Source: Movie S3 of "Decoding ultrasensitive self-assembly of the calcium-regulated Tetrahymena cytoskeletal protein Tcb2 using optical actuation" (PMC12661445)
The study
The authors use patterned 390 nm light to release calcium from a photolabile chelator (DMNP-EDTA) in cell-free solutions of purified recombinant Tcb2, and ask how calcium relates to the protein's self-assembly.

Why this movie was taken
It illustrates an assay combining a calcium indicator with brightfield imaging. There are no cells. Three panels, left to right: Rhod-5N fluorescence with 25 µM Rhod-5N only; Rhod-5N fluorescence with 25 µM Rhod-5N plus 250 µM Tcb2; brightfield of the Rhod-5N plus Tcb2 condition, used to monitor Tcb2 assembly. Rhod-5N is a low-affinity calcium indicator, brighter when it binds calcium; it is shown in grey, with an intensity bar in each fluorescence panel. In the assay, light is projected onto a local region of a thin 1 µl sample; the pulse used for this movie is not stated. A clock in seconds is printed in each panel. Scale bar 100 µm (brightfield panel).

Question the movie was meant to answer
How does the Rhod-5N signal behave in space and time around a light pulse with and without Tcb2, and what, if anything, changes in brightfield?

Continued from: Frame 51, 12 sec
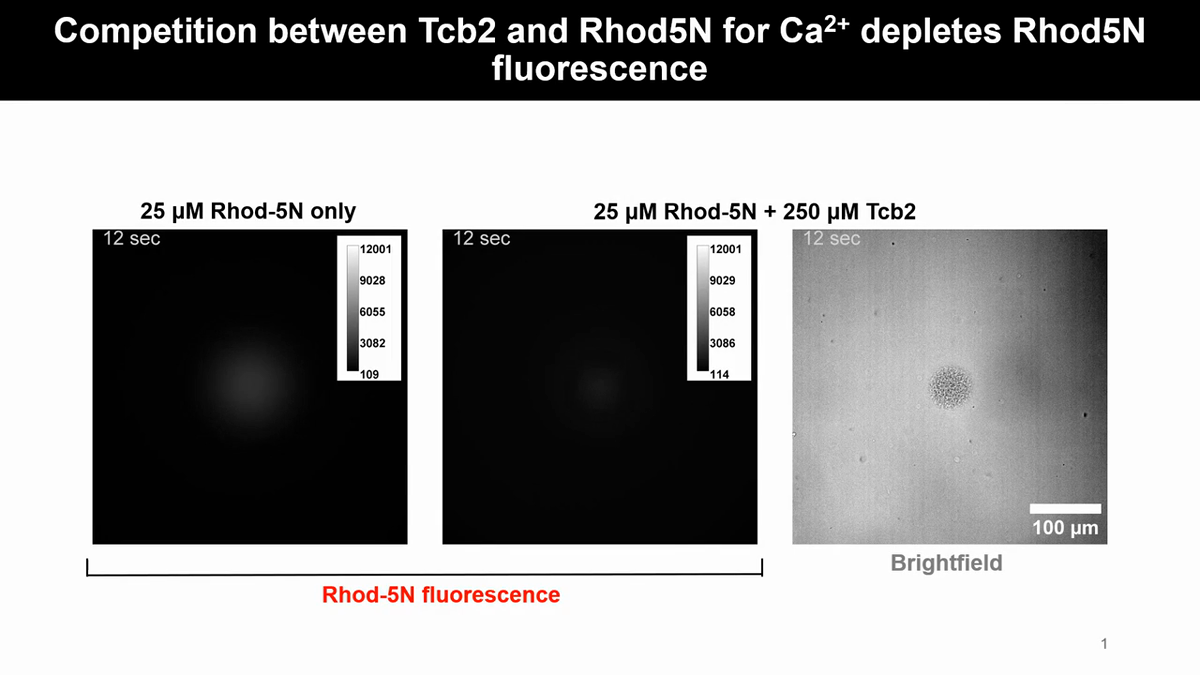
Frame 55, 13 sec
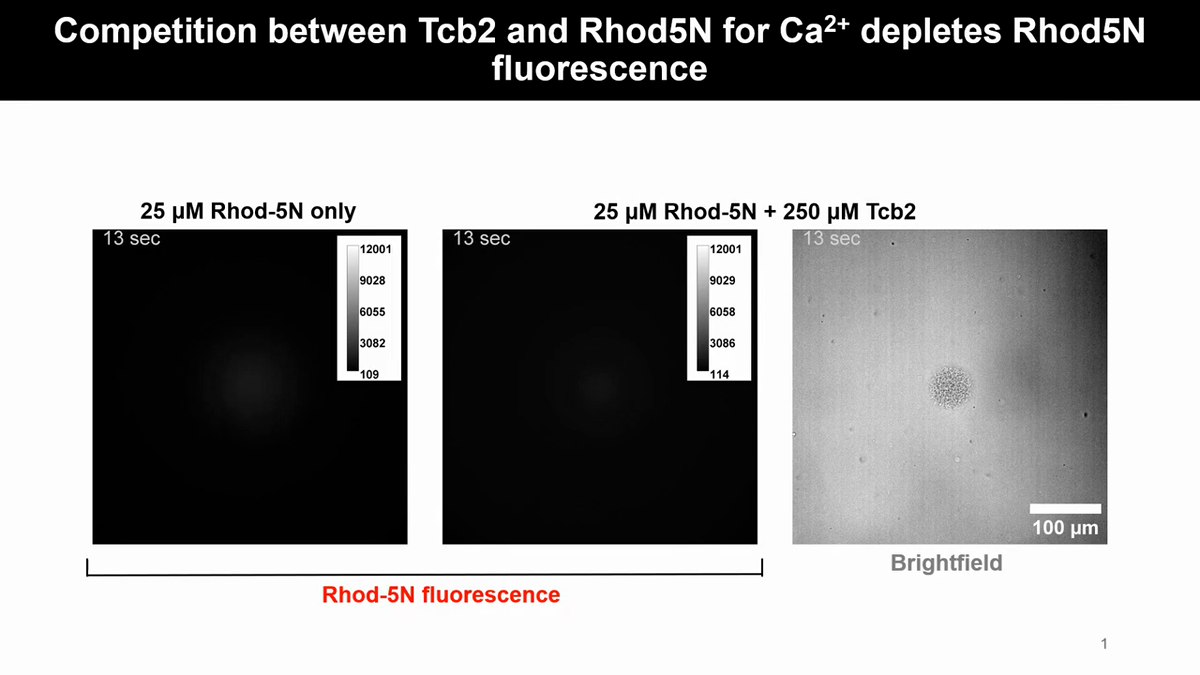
Calcium is still leaving Rhod-5N: in the dye-only sample the centre loses roughly another half of its brightness between 12 and 13 s, leaving a faint dome that has not visibly spread. The fractional loss per second is not easing, whereas diffusion alone from a spot in a thin sample should slow as the gradient flattens. That favours an added sink, probably intact DMNP-EDTA recapturing calcium around and within the lit area.

With Tcb2, the dye spot loses about a third again, so its fall is the slower one and its residue is now about half the dye-only one. Calcium released gradually from Tcb2 would produce that lag, although both residues are close to the display floor. The competition is best judged during the pulse, when the signals differed most.

The granular Tcb2 patch stays about 60 µm across with its granules in place, but its darkening weakens by another fifth. Tcb2 has lost over a third of its darkening since 10 s but much less granule contrast, which fits slow loosening or dissolution of a network that still holds together. In related Tcb2 networks, calcium is reported to leave quickly after the light goes off while the protein network dissolves slowly (PMC13035854), which would fit this order.

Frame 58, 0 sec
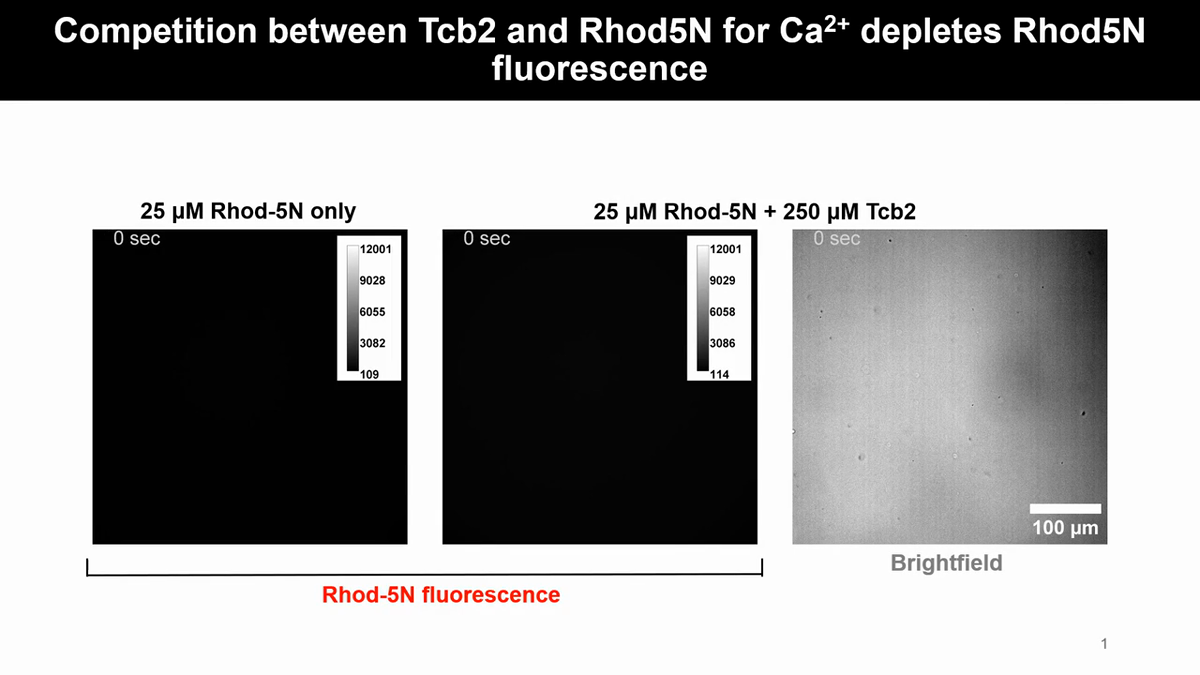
The movie has looped: the clock returns to 0 s, so this is the resting sample before the pulse, not a recovery. The abrupt loss of the granular patch is therefore not Tcb2 disassembling, and the last dye signal did not vanish in one step. Complete disassembly was never seen; the record ends at 13 s with a paler but intact Tcb2 patch, leaving its lifetime and reversibility open.

The replay does set the end state beside the baseline. In the dye-only sample, Rhod-5N at 13 s still glows faintly above its resting level, so free calcium had probably not been fully cleared, although altered dye background could contribute. With Tcb2, the residue is about half as large but also clearly above its own baseline. Brightfield shows smooth, unassembled solution where the patch later forms, confirming that its texture arose during the recording. Tcb2 assembly thus outlasts most of the reported calcium rise, but its bound calcium remains unmeasured.

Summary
This cell-free system links caged calcium, a weak dye and a calcium-binding protein. Light cleaves DMNP-EDTA, and the freed calcium is shared among dye, intact cage and Tcb2. Until 4 s, Rhod-5N stays dark in both samples and Tcb2 shows no visible assembly. By 5 s the pulse has released calcium: Rhod-5N alone lights a disc about 75 µm across, which reaches about 120 µm by 8 s. With Tcb2, the dye spot stays about 45–50 µm wide at half height and rises from about an eighth to a third of the dye-only level, probably because Tcb2 captures most of the calcium near its source and gradually fills. Tcb2 assembles there: the first fine granules are visible at 5 s, the patch is plainly granular by 6 s, and it reaches about 57 µm at 8 s, beyond the roughly 45 µm lit spot. The pulse ends between 9 and 10 s, after about 5 s. Patch growth stops, and dye-only fluorescence falls steeply through 13 s without spreading, as diffusion and probably recapture by intact cage lower free calcium. The Tcb2 patch persists, about 60 µm wide, to 13 s but pales, losing over a third of its darkening. The return to 0 s is a loop, not disassembly.

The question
The movie answers most of it. It clearly shows that the Rhod-5N signal is bright and spreading without Tcb2 but weaker and confined with it (5–9 s), and that both signals fade after about 9 s (10–13 s), the Tcb2 one more slowly at the end. Brightfield gains a granular patch from the lit region outward, which outlasts most of the dye signal. Competition for calcium is the best explanation, but the movie does not prove it: Tcb2 could dim calcium-bound dye directly, or the pulses might differ. Pulse-excited fluorescence is an unlikely cause of the dye-only signal, which fell by the same fraction far outside the lit spot. There is no dye-only brightfield view, but in the same study's Movie S4 an EF-hand 4 mutant forms no texture after uncaging, so the granules are almost certainly Tcb2.

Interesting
First, Tcb2 assembles as many granules rather than a uniform gel, and from about 8 s they hold their places. That suggests an arrested network more than mobile droplets. I am confident of the texture, not the mechanism. Labelled Tcb2, with photobleaching recovery and varied concentration, would test it.

Second, the patch stops growing near 60 µm when the light goes off, although dye-only calcium spreads about twice as far. Assembly may need a threshold calcium load, with unassembled Tcb2 buffering the margin. Moderately sure; varying pulse dose and Tcb2 concentration should shift the edge predictably, and EF-hand mutants would test the buffering.

Third, the assembly falls away much more slowly than free calcium (10–13 s). Tcb2 may retain calcium, or the network may come apart slowly after losing it, giving the system a short memory; related work reports fast calcium loss and slow network dissolution (PMC13035854). The study's Movie S2 also shows a patch paling over about 25 s after its pulse. Longer recording here, added EGTA and repeated pulses would show lifetime and reversibility, and a higher-affinity indicator would show how far free calcium really falls.

